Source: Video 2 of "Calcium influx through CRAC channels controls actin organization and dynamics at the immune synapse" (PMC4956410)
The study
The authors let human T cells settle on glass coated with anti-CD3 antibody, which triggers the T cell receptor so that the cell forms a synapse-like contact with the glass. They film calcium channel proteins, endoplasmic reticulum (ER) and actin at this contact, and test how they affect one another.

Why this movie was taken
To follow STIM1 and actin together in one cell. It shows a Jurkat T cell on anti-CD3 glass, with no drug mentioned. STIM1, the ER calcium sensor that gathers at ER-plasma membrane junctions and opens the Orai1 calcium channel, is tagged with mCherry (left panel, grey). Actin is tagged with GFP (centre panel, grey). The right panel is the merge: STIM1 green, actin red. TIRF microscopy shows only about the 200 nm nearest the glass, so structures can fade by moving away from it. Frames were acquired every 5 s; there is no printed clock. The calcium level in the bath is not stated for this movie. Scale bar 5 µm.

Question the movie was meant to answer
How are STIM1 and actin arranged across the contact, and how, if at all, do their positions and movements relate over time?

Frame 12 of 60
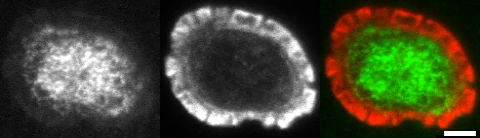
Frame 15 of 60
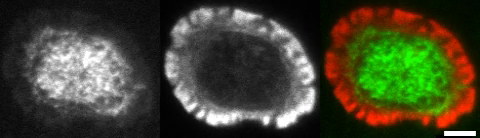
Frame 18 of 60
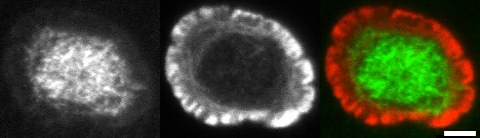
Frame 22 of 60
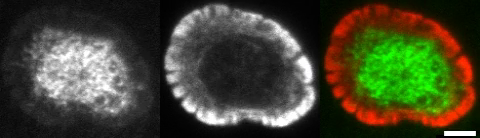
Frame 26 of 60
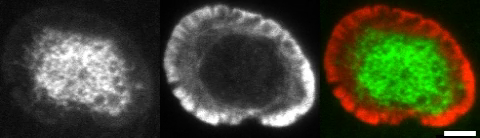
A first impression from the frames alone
The outlying STIM1 site appears to lie on the same radial line as a recurring actin cleft. Seen: when peripheral ER draws in, one STIM1 process stays behind in pale actin (clearest in frames 14-18). It points at the notch dividing the right-hand actin block from the lobe. The notch is open in about frames 11-22, closes by 24-26, and a cleft is again present near the same site at about 36-43. The STIM1 spot brightens and dims in place throughout, while the cleft is shut for part of that time. My notes treated STIM1 and clefts as unrelated because STIM1 does not enter clefts, but this alignment suggests a link. Inference: a microtubule or membrane feature could hold ER and weaken lamellipodial actin along one radius. Alternatively, local calcium entry at an ER-plasma membrane junction could suppress branching or promote disassembly just outside it. Chance alignment in one cell with many clefts is a serious alternative.

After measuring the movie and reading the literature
Still STIM1 spot near a reopening actin notch
In one T cell, one spot of the calcium sensor STIM1 stays still just inside an actin rim notch that opens, shuts and reopens, but counted over all such sites the line-up is no better than chance.

A link would need three tests: that STIM1 sites sit behind notches more often than chance, that this repeats in other cells, and that a shared microtubule, adhesion or calcium source is present. The first came out not significant. The second could be run only with a general ER label and failed. The third cannot be run, since none of these was labelled in this cell.

What is seen is sound. As the ER is drawn toward the centre of the contact, one STIM1 process on the right is left behind and becomes a spot that lasts to the last frame. It shifts about 0.2 um, no more than stage drift, and actin there is 18-24% below its flanks. Just outward, the dense actin rim has a notch: open in frames 11-22, shut in 23-35, reopening from about 36 and staying so to frame 60. While open, notch and spot are 0.5-1.1 um apart along the rim, so 'nearby' fits better than 'on the same line'.

What does not hold up is the link. The rim has about 20 notches, and a random point lies this close to one 40-45% of the time. Of 15 persistent STIM1 sites, 9 lie within 3 degrees of a notch, against 42% expected (P=0.125). Adding ER sites in Videos 3 and 9 gives 16 of 28 (P=0.10). Persistent sites are not concentrated in thin actin either: 15 of 28, P=0.38. Nor is stillness unusual: 23 of 27 long-lived STIM1 tracks in this cell moved under 5 nm/s, against 2 of 7 in Video 1.

Some evidence points the other way. The notch reopened at nearly the same angle, and one whole-rim comparison in this cell is strong (r=-0.26, p=0.003, with or without this site). It fades at a shallower depth and is absent in the ER of Videos 3 and 9.

The local calcium idea is disfavoured: the spot persists and tends to be brighter with the notch shut, and actin at the spot does not change as the notch opens and shuts. A notch may also be membrane lifting out of the TIRF field.

The nearest paper is the source itself, which reports immobile ER tubules in actin-sparse regions in 8 of 20 cells; its Fig 1D shows this spot without comment. What remains new is one STIM1-labelled example in one cell. Cause and mechanism are untested, and chance is the favoured explanation.

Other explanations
1. Shared local thinness: actin-sparse lamella lets this ER process stay and the rim be notched. About 13%. For: actin 18-24% below flanks here; immobile tubules in actin-sparse regions in the paper, 8 of 20 cells. Against: no excess of persistent sites in low actin, 15 of 28; local actin at the spot does not change when the notch shuts.
2. A microtubule or adhesion holds the ER and weakens the rim on one radius. About 8%. For: ER tubules extend with EB1; ventral ER contacts anchor to focal adhesions in other cells. Against: EB1 and rim clefts in Video 5, r=-0.09, p=0.10; not labelled here.
3. Local calcium entry opens the notch. About 2%. Against: spot present, and tends to be brighter, with the notch shut. Orai1 and calcium were not imaged.
4. Optical artefact. About 2%. The spot is bright where GFP is low, so not actin bleed-through. The notch may be membrane lifting; the paper says the lamellipod 'ruffled in and out of the TIRF plane'.

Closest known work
Nearest: PMC4956410 (source, opened). Same: ER tubules immobile in actin-sparse regions of the Jurkat contact, 8 of 20 cells. Differs: ER-mCh, not STIM1; no notch alignment. Left as new: one STIM1-labelled example beside a reopening notch.
PMC10917420 (passages opened): ventral ER-plasma membrane contacts barely move (400 nm/min on average), last over 10 min and anchor to focal adhesions through VAPA. Same: long-lived contact near the edge. Differs: Caco2 cells, no STIM1-notch relation.
PMC9592083 (passages opened): microtubules restrict actin polymerisation to the B cell synapse. Cell-wide; no ER or clefts.
PMC11236710 (search opening only): ER-plasma membrane contact gradients in migrating cells; different scale and cell type.

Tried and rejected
Results against a link, all kept: site counts 9 of 15, 4 of 7, 3 of 6; low actin at persistent sites 9 of 15, 3 of 7, 3 of 6; peak matching p=0.03 (frames 11-22), 0.18 (23-35), 0.34 (36-60), 0.20 overall; shallower whole-rim band p=0.03, 0.125 without the site, and 0.13 at another setting; same-depth correlation at 1-3 um p=0.10. ER with rim actin in Video 3 r=+0.10, in Video 9 r=+0.06; ridge test p=0.11 and 0.31.
Results for: whole-rim p=0.003 at 2-4.5 um; same-depth 2-4.5 um r=-0.40, p=0.003 in this movie and r=-0.15, p=0.02 in Video 3; ridge test p=0.006 in this movie.
Lag test: peak 0.2 at zero, no leader. A first Video 9 result of r=0.25-0.40 was dropped: suspected dark-sector mask artefact, gone after masking.
My earlier claim that stillness set this spot apart was withdrawn: 23 of 27 long tracks here are as still. In Video 1 it is 2 of 7. Many settings were tried, with no multiple-testing correction; windows and frames are not independent.

